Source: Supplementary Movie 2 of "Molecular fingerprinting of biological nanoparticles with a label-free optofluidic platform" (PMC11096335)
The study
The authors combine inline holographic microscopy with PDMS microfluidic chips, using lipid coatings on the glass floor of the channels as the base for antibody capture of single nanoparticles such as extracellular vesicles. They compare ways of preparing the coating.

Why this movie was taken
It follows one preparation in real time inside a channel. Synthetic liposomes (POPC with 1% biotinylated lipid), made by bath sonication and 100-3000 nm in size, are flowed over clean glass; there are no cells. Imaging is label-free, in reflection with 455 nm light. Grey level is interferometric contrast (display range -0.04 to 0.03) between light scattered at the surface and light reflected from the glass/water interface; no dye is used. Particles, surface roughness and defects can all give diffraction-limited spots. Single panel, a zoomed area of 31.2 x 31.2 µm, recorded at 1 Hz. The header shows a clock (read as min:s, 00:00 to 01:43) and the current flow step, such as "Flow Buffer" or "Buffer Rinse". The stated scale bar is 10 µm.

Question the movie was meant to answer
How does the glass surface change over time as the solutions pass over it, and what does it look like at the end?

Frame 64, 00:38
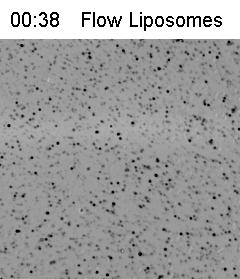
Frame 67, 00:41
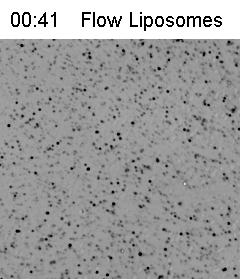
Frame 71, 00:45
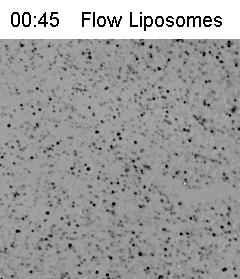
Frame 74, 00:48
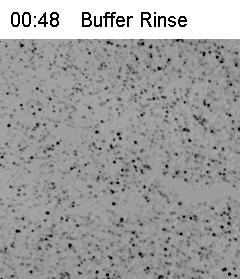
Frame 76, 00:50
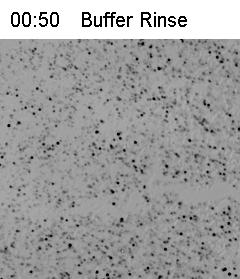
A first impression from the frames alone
A sharply bounded vesicle-free patch forms in about one second during liposome flow, stalls, then widens before the rinse label. Seen: established strong and faint vesicles vanish together by 00:41. By 00:42 a smooth strip with a scalloped border is there, and its core stays free of visible vesicles while neighbours keep gaining them. It changes little until 00:46, then widens by 00:47, before 'Buffer Rinse' at 00:48. Known: bilayer edges on silica can open neighbouring vesicles. Inference: this is the nucleus of the supported bilayer. A burst, a stall and a restart do not fit steady edge growth. Possible causes are one large liposome supplying lipid in a pulse, or growth limited by how many vesicles lie at the edge. The strip also lies beside vesicle-bearing glass in the same frame, so it offers the best internal step for measuring the film's own contrast.

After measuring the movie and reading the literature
Vesicles vanish together along a ten-micron strip
In one movie of liposomes flowing over glass, about fifteen of twenty-two attached vesicles along one strip about 10 µm long disappeared within a second, leaving a smooth band that barely grew for several seconds before the whole surface cleared; whether the band was membrane or bare glass is not known.

Vesicles that stick to glass can burst and join into a flat bilayer. The first reader saw a smooth strip open suddenly among attached vesicles, stall, then widen. This is one event in one movie, and no second movie of this preparation exists to repeat it.

Seen: around 00:41, 15 of 22 vesicles in a 9 x 2.5 µm box vanished in one step, against 3-5 in the worst box at any earlier step from 00:30. The smooth core then stayed at about 4 µm² for four seconds. The later 'widening' is a piece of the upper edge; looser thresholds show no net growth until about 00:51.

How fast was it? Each frame averages one second, so leftover signal dates a loss. Of 14 vesicles lost within 2.1 µm of the core, 13 left 18% or less. But 12 of 18 vesicles lost elsewhere in that frame look equally early, a difference that is not significant (P about 0.09), and a few faint strip vesicles lag. My first test gave P<5e-5, but included three vesicles off the strip. So 'most within one second' stands and 'a third of a second' is only suggested. A single front at the published 1.4 µm/s would still be too slow; several nuclei in a row would not.

A bright-centred spot appears on the strip's edge in the same frame, lasts five frames and fades, the only lasting one in 54 frames. As it fades, 4 of 11 nearby vesicles go (P=0.06). I infer, at about even odds, a micrometre-size liposome or lipid lump that burst there. Cause and mechanism are untested.

A membrane in the strip is not shown. Its grey equals that of the gaps, and the lack of newcomers could be chance. Swept, bare glass remains possible, though a large object crossing three seconds earlier cleared nothing.

The strip is not shown to be the nucleus of the whole film: in 00:47-00:50 vesicles beside it are lost no faster than far ones, 11 of 256 per frame, though slightly faster in 00:43-00:46, and clearing begins at the top left. Field-wide losses were rising before the rinse label.

Movie 1, with 30 nm liposomes, shows no patch in the frames sampled before peptide. The paper says larger liposomes rupture more readily; Fig. 2C shows only end states. Patches at critical coverage and bursting giant vesicles are known. What is left is the burst-and-stall sequence, once. A dye at 50-100 Hz would decide it.

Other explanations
1. Cooperative bilayer nucleation at critical coverage (0.25). FOR: field-wide losses rise from 19-26 to 41-54 per window at the same time (part of that rise is the strip itself), later with an e-fold of 4.8 s before and through the rinse label. Early losses were also common off the strip in frame 67 (12 of 18). AGAINST: burst then stasis; in frames 73-76 vesicles within 3 µm of the core are lost no faster than far ones (11/256 = 0.04 against 0.06 per frame). In frames 69-72 they are lost slightly faster (11/259 = 0.04 against about 0.03 beyond 5 µm), so weak edge growth then is not excluded.
2. A passing object swept vesicles off, leaving bare glass (0.22). FOR: strip roughly along the flow axis, no film step, no significant exclusion. AGAINST: scalloped edges; no left-to-right order (r=0.03), though 1 Hz would hide a fast sweep; one large out-of-focus object crossing at frame 64 cleared nothing, which is 1 control and it may not have touched the surface.
3. Codec, normalisation or dropped frame (0.03). Vesicles beside the strip stay put and the core persists; a short unseen time gap before frame 67 would loosen the timing but not remove the patch.
4. Strip as THE nucleus of the whole bilayer: not supported. Clearing starts at top left and ends at the bottom.

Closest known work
Nearest opened: PMC11869362, vesicle fusion in flow on silica and glass: patches appear at random at critical coverage, merge, and advance as a front at 1.4 +/-0.3 µm/s. Same: local patches before global clearing. Left as new: only the one-second multi-vesicle burst followed by a several-second stall, label-free, with a bright spot on the edge (one event).
PMC9097520 (opened): giant vesicles burst on glass into round or heart-shaped patches, lipid ones often as a cascade. Same: one large vesicle makes a patch at once. Differs: no carpet of small vesicles.
PMC5521307 (opened): sonicated POPC, ensemble QCM-D, critical coverage then rupture; no imaging of patch growth.
PMC2680641: abstract only.
PMC1861791 (Hamai 2007, giant vesicle rupture): not openable.
Andrecka et al. 2013 (interferometric imaging of bilayer formation): cited in the review file, not found in search, not read; it may already report such patches.

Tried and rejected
- Void-size null with random positions: useless, random fields have larger voids than the real one; replaced by the box-loss scan.
- First reader's grey-step test: no step. The band at frame 64 shows broad grey changes survive processing, and a normal-incidence Fresnel estimate gives 22 or more levels darker for film against bare glass. Either gaps and strip carry similar material, or the strip is bare, or the estimate is wrong for this optics.
- Newcomer exclusion: underpowered, P=0.11-0.36.
- Nearest-neighbour clustering of losses: P=0.02-0.05 at frames 66-67, similar values at 57-59 without a patch.
- Timing null of a check: set included 3 off-strip vesicles and it treats frames alike; the same-frame control is weaker (P about 0.09), so the sub-second claim was narrowed.
- Losses around the bright spot in frames 69-70: 0 of 8 within 2 µm, as expected for a stall.

